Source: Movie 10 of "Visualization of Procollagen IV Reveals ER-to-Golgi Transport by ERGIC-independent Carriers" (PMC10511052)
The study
The authors put a fluorescent tag on the collagen IV α1 chain and follow it in living HT-1080 human sarcoma cells, which also make their own collagen IV. They ask how this long cargo (~400 nm) travels from the endoplasmic reticulum (ER) to the Golgi, and which factors it needs. Ascorbic acid, needed for collagen folding, is added to start transport.

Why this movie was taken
It compares the cargo with RAB1B, a small GTPase that regulates ER-to-Golgi transport and is used as a marker of the ER-Golgi intermediate compartment (ERGIC). Green is cfSGFP2-col4a1 (tagged procollagen IV); red is mScarlet-RAB1B; overlap appears yellow. No knockdown is described for this movie. It is a single merged panel. The printed clock runs from 01:03:27 to 01:04:54 (h:min:s), about 3 s per frame over 30 frames; it probably counts from ascorbic acid addition, but this is not stated for this movie. Scale bar 5 µm. No structure is labelled in the frames.

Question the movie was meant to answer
Where is RAB1B relative to procollagen IV, including any moving cargo-containing vesicles?

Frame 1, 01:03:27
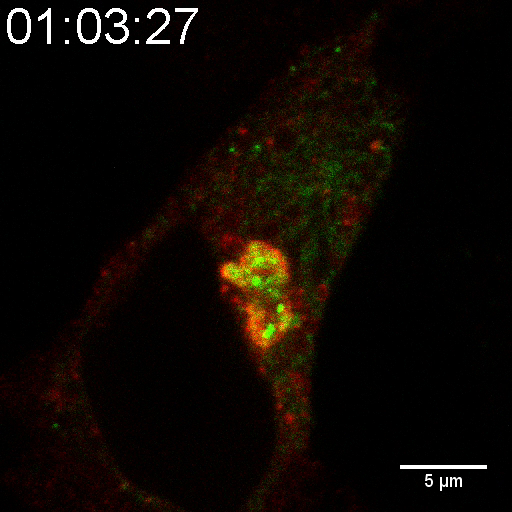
This HT-1080 cell is caught in the middle of exporting procollagen IV, with much of the visible cargo already gathered beside the nucleus. Collagen IV chains assemble into a trimer in the ER, where ascorbate supports the prolyl hydroxylation that stabilises the triple helix. The ~400 nm product must then leave at ER exit sites, although a conventional COPII vesicle is only 60–100 nm wide. RAB1B, when GTP-bound, sits on ERGIC and cis-Golgi membranes and recruits tethers and other effectors there. If it travels with the cargo, moving procollagen carriers should bear RAB1B; if it acts at fixed sites, they may lack it.

Tagged procollagen forms a faint mesh through the cytoplasm, probably ER, and is concentrated in two lobes against the dark nucleus, most likely the Golgi with adjoining ERGIC. RAB1B overlaps it there but extends along the lobes' outer edges, while the brightest procollagen foci inside carry relatively little RAB1B, perhaps cargo packed in cisternal swellings or already past the RAB1B-rich membranes. Further out, several small procollagen puncta show no obvious RAB1B, and many RAB1B puncta, probably peripheral ERGIC, show little cargo. One still frame cannot tell which puncta move, or whether they head toward the Golgi or the cell surface.

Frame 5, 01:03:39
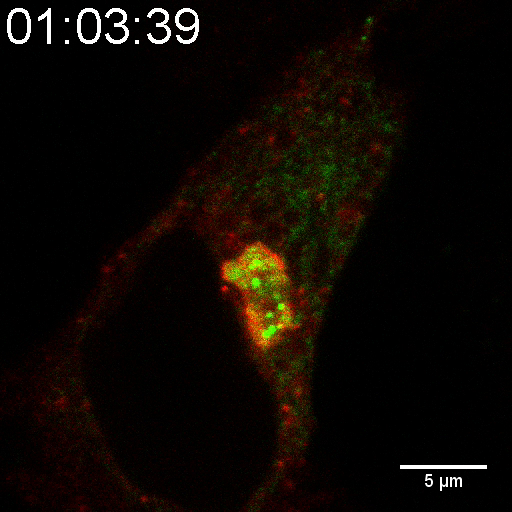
The cell's peripheral procollagen is now clearly mobile, while at least some RAB1B sites hold their places. One procollagen IV carrier makes a short run away from the Golgi/ERGIC: first seen right beside a RAB1B punctum near the cell margin, it shifts about 1.2 µm and then 0.6 µm toward the tip in successive 3 s steps, then dims almost in place. It takes no visible RAB1B with it, and the RAB1B punctum it passed stays nearly put, as ERGIC membranes parked near exit sites would. It could be a post-Golgi carrier heading outward or an ER-derived one on a detour, since its origin was not resolved. By the end, two cargo puncta lie near the cell's tip.

Another RAB1B-poor procollagen punctum appears between the nucleus and the upper Golgi/ERGIC lobe, lingers within about 0.5 µm for several seconds, then touches the lobe and is no longer distinct. It may have docked and delivered its cargo, but drifting out of the focal plane would look the same.

Inside the lower lobe, an extra cargo focus becomes distinct beside the large ones, probably by local redistribution. These observations favour RAB1B acting at membranes the cargo visits, though carriers could hold RAB1B below detection.

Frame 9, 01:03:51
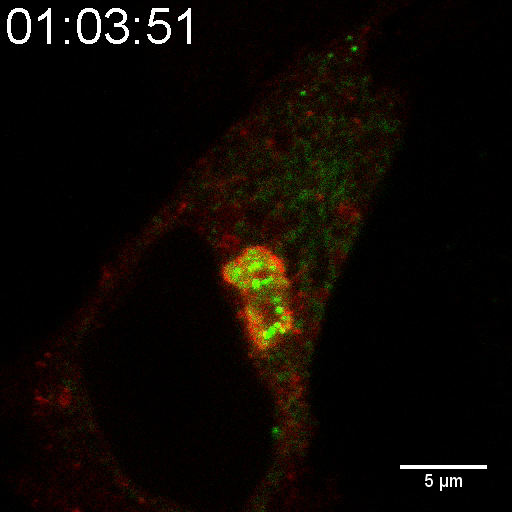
Procollagen IV keeps moving in small carriers without detectable RAB1B, which remains strongest along the margins of the Golgi/ERGIC lobes. Near the cell's tip, the cargo puncta increase from two to three or four, then linger within a few micrometres for the last 6 s. Deeper in the cytoplasm, another RAB1B-poor punctum, faint from 01:03:45, stays within about 0.3 µm for 6 s and brightens at the end, so that carrier is paused or tethered rather than travelling. Beside the nucleus, another appears and shifts only about 0.6 µm in 3 s. None makes a traceable run to the Golgi, so the tip group could be ER-derived carriers or, given its distance from the Golgi, post-Golgi carriers awaiting secretion.

Inside the lower lobe, the separate cargo focus noted earlier moves up against the large ones, and in the upper lobe a bright focus becomes extended sideways. Cargo is probably redistributing within or between cisternae, though fusion is unresolved. One RAB1B spot near the upper lobe disappears without visible cargo, while the patch at the cell margin facing away from the nucleus persists, so RAB1B sites are not all fixed.

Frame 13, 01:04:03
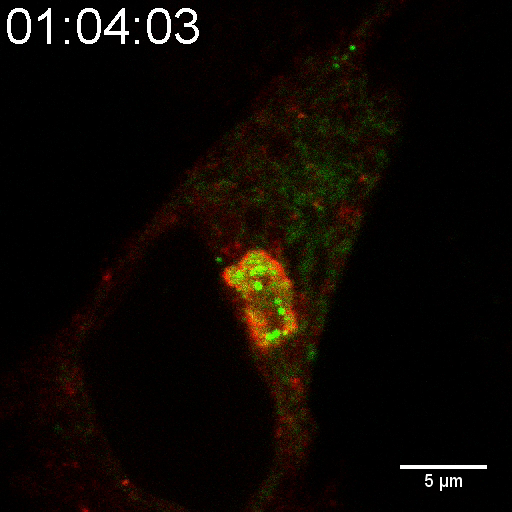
Procollagen IV carriers keep appearing, shifting and vanishing without detectable RAB1B, while RAB1B persists along the outer membranes of the Golgi/ERGIC lobes. The tip group of three or four cargo puncta rearranges but stays within a few micrometres for the whole 12 s, so those carriers are probably tethered or confined. The deeper punctum, paused until now, shifts about 0.8 µm toward the tip and is then lost. This repeats the outward direction of the earlier short run, but is too brief to show it is a secretory carrier. Another carrier shows for a single frame in the thin cytoplasm beside the nucleus. In the last frame, a RAB1B-poor punctum appears between the nucleus and the upper lobe, about 0.7 µm from it and close to where an earlier punctum touched the lobe; whether it is arriving or leaving is unseen. At the lower lobe's outer corner, small cargo spots show briefly and are gone 3 s later, equally compatible with delivery, departure or focus drift.

Within the upper lobe, the sideways-extended focus rounds up again, suggesting reversible local redistribution of cargo. The RAB1B patches beside that lobe and at the far cell margin persist with little cargo.

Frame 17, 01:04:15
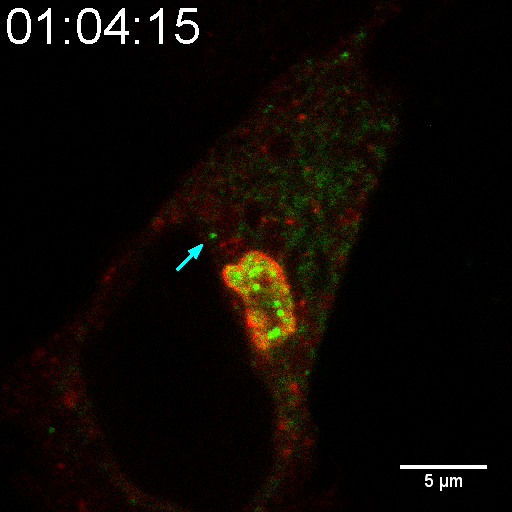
A procollagen IV carrier now makes the first traceable approach to the Golgi, without detectable RAB1B. The authors' arrow follows it from a faint punctum in the cytoplasm about 5 µm from the upper Golgi/ERGIC lobe. It covers about 3 µm in 3 s, mostly sideways to the nuclear edge, and barely moves (about 0.6 µm) for the next 3 s, still some 4 µm from the lobe. Then it turns and covers a little over 2 µm, halving that distance to about 2 µm. Steps near 1 µm/s fall within the 0.2–3.1 µm/s reported for ER-to-Golgi carriers (PMC4021352); with the pause and turn they suggest motor-driven travel on microtubules, perhaps dynein with a change of track, though neither is labelled and 3 s sampling leaves the linkage inferred.

The carrier ends close to the RAB1B patch beside that lobe but still looks separate from it. Delivery is not yet seen, and its start at an ER exit site was not resolved. Inside the lobes the cargo foci change little, while RAB1B now joins the lobes more clearly along the side away from the nucleus, giving one curved ribbon, though a small focus shift could do the same. The tip group thins to one or two distinct puncta. The run strengthens the case that RAB1B acts at membranes the cargo reaches rather than riding on the carrier.

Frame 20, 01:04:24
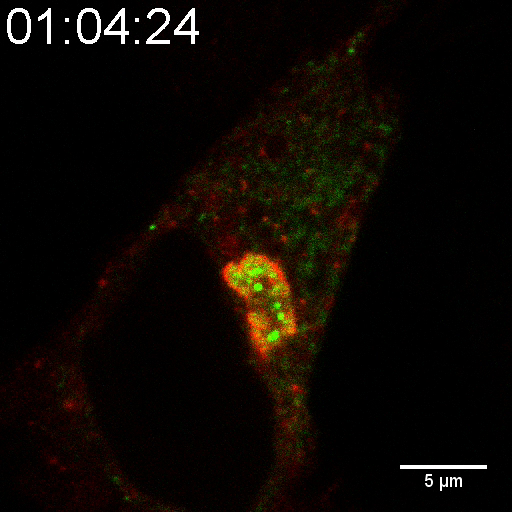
The arrowed procollagen IV carrier drops from view, but whether it was delivered stays open. Three seconds after its last position it is gone and the authors' arrow ends; at roughly 1 µm/s it could have crossed the remaining 2 µm to the Golgi/ERGIC. However, 6 s after that last position a fainter RAB1B-poor punctum lies only about 1 µm away, and in the next 3 s it shifts about 0.6 µm, ending roughly 3 µm from the lobe. It could be the same carrier, returned to focus and turned back, or a different one. The RAB1B patch beside the upper lobe holds no distinct cargo spot. One focus inside that lobe looks somewhat brighter and rounder, but this cannot be tied to that carrier.

A second RAB1B-poor carrier appears in the thin cytoplasm beside the nucleus and moves about 2 µm in 3 s along the nuclear border, in the direction of the tip. This is again compatible with microtubule transport. It stays about 5 µm from the Golgi, so two positions cannot establish its destination. At the opposite cell margin, a bright cargo punctum shows briefly and is lost. Near the tip, cargo puncta stay confined. RAB1B keeps outlining the lobes, so it still marks the compartment rather than detectable moving carriers.

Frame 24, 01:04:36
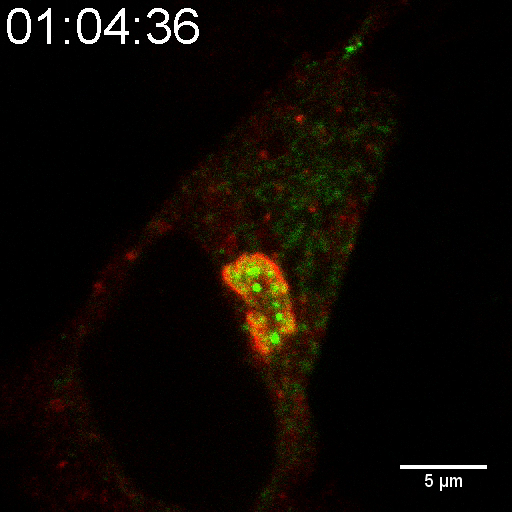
A procollagen IV carrier makes a longer traceable run here, heading away from the nucleus along the cell margin toward the tip, without detectable RAB1B. The carrier seen beside the nucleus at the last note covers about 1.5 µm in each of the next two 3 s steps, then dims and is lost. It stays roughly 5 µm from the Golgi/ERGIC throughout, so it skirts that compartment rather than approaching it. Its steady course, about 0.5 µm/s, fits microtubule transport. It could be a post-Golgi carrier, though its origin was not seen. In the last frame, a fainter cargo punctum shows about 0.9 µm from the upper lobe, near where earlier ones appeared, without a visible approach.

At the tip, cargo puncta spread along the margin gather into a brighter, RAB1B-poor cluster where the cell narrows, possibly before secretion; no release is visible.

Inside the lower lobe, one cargo focus dims slightly over the last 6 s while its neighbours persist, through redistribution, exit or focus drift. RAB1B keeps outlining the lobes. A RAB1B spot brightens beside the nucleus at 01:04:33, within about 0.5 µm of where the margin carrier first came into view 12 s earlier; the carrier has long left, so RAB1B marks the site rather than travelling with it.

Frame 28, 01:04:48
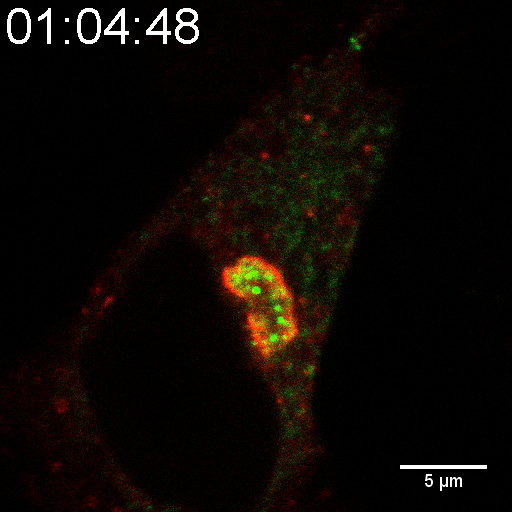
Two more procollagen IV carriers come into view without detectable RAB1B, and neither reaches the Golgi visibly. One appears at the cell margin beside the nucleus and shifts about 0.5 µm toward the tip in 3 s. The other sits between the nucleus and the upper Golgi/ERGIC lobe, almost exactly where the arrowed carrier was last seen, moving only about 0.2 µm while still some 2 µm from the lobe. Both leave their positions in the next 3 s, when a fainter cargo spot appears about 2 µm further from the Golgi. It could be the second carrier travelling outward, but a new carrier is as likely. Repeated use of these places suggests a shared track.

Separate RAB1B puncta lie along the same margin, as close as about 1 µm to the first carrier without overlapping it. One holds its place while others shift or come and go, so only some are probably mobile ERGIC elements. At the opposite margin, RAB1B briefly forms a streak about 1 µm long, and a cargo punctum then sits at the same spot with RAB1B abutting it, a possible but unproven ERGIC contact.

The lower-lobe focus that had dimmed is bright again, so it had probably shifted in focus or rearranged rather than left. Cargo foci otherwise persist within the RAB1B-rich outline, and the tip cluster stays put, still without visible release.

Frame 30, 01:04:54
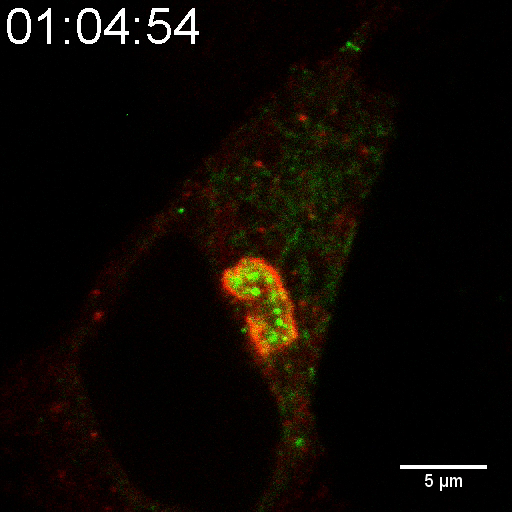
Procollagen IV is still moving through the cytoplasm in small carriers without detectable RAB1B as the movie ends. Three distinct carriers come into view in the last 3 s: one at the cell margin beside the nucleus, one in the narrow cytoplasm beyond the lower Golgi/ERGIC lobe, and one about 0.5 µm from that lobe, on its nuclear side. The last could be about to deliver cargo or have just left, but a single position cannot say which. The margin carrier may be the faint spot seen about 1.5 µm away 3 s earlier. By contrast, the cargo punctum at the opposite margin stays within about 0.2 µm, while the RAB1B beside it fades.

Two RAB1B puncta at the nuclear margin nearly hold their places over the final 3 s, so any ERGIC movement there is intermittent. The tip cluster changes shape but stays put.

Across the movie, RAB1B outlines the compartment where cargo gathers, but is not detected on moving carriers. Procollagens III and X differ: many of their carriers bear RAB1B (PMC11930776). For procollagen IV, RAB1B probably acts at the membranes where carriers form or arrive, though low levels on carriers, and any need for RAB1B, remain untested here.

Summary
Procollagen IV trimers leave the ER after ascorbate-dependent folding and travel to the Golgi, where RAB1B regulates membrane tethering at the ERGIC and cis-Golgi. From 01:03:27, this cell holds cargo in a faint, probably ER mesh, in small puncta and in a juxtanuclear Golgi/ERGIC rimmed by RAB1B. Small carriers appear, shift and vanish throughout, without detectable RAB1B. One moves about 1.8 µm toward the tip at 01:03:30–01:03:36. Around 01:04:06–01:04:15, the arrowed carrier runs to the nuclear edge, pauses and turns toward the Golgi, at about 1 µm/s in its fast steps. It is gone at 01:04:18; delivery is possible but unseen, and a fainter punctum about 1 µm from its last position at 01:04:21 shifts away from the Golgi. Another carrier moves along the margin toward the tip at 0.5–0.7 µm/s (01:04:21–01:04:30). Cargo puncta near the tip gather into a cluster by 01:04:36, which remains at 01:04:54 without visible release. Inside the Golgi/ERGIC, cargo foci rearrange, and RAB1B strengthens along the side away from the nucleus, so by 01:04:15 the two lobes look like one curved ribbon; a focus shift could contribute. The speeds fit motor transport on microtubules, which are not labelled.

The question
RAB1B lies mainly on the Golgi/ERGIC, overlapping procollagen IV there but strongest along the outer rim, while the brightest cargo foci sit inside (all frames, clearest at 01:04:15–01:04:54). It also marks peripheral puncta with little cargo. The moving carriers carry no detectable RAB1B, including the arrowed one (01:04:15) and the late margin carrier (01:04:54); among the brighter peripheral cargo puncta, none shows RAB1B contrast like that of the clear RAB1B puncta. Contact outside the Golgi is rare: RAB1B abuts one nearly stationary cargo punctum at 01:04:48. Other work likewise describes procollagen IV carriers without ERGIC membranes, whereas procollagen III and X carriers contain RAB1B (PMC11930776). The movie answers the location question clearly for the compartment and partly for carriers: low RAB1B could escape detection, 3 s sampling breaks tracks, and neither ER origin nor Golgi fusion was seen. It does not test whether transport needs RAB1B.

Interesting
1. Cargo foci inside the RAB1B rim stay discrete. The large lower focus at 01:03:27 becomes compact by 01:04:33 and gives way to smaller ones by 01:04:54. Procollagen may be packed in cisternal swellings that divide or move past cis membranes. The pattern is clear; its meaning is uncertain. Test with cis- and trans-Golgi markers, super-resolution and correlative electron microscopy.

2. A RAB1B punctum in the cytoplasm toward the tip can be followed in every frame from 01:03:54 to the end within about 0.5 µm, dimming at 01:04:21–01:04:24 and touched by a small cargo spot only once (01:04:42). It is probably a stable ERGIC site, serving other cargo or awaiting procollagen. Test with SEC16, ERGIC-53 and RAB1B photobleaching.

3. Cargo collects where the cell narrows at its tip (01:04:36–01:04:54), possibly a secretion site or extracellular deposit. In HeLa cells, other cargos including collagen X are secreted at hotspots beside focal adhesions (PMC6605799). Accumulation is fairly certain, its nature is not. Test with surface-accessible antibody labelling, total internal reflection imaging, and RAB6 or exocyst markers.

4. Carriers reappear at the same few places: the thin cytoplasm beside the nucleus (01:03:54, 01:04:24, 01:04:42) and the gap between the nucleus and upper lobe (01:03:30, 01:04:03, 01:04:15, 01:04:42). They may share microtubule tracks used in both directions. Confidence is low with so few carriers. Test with labelled microtubules and faster imaging.

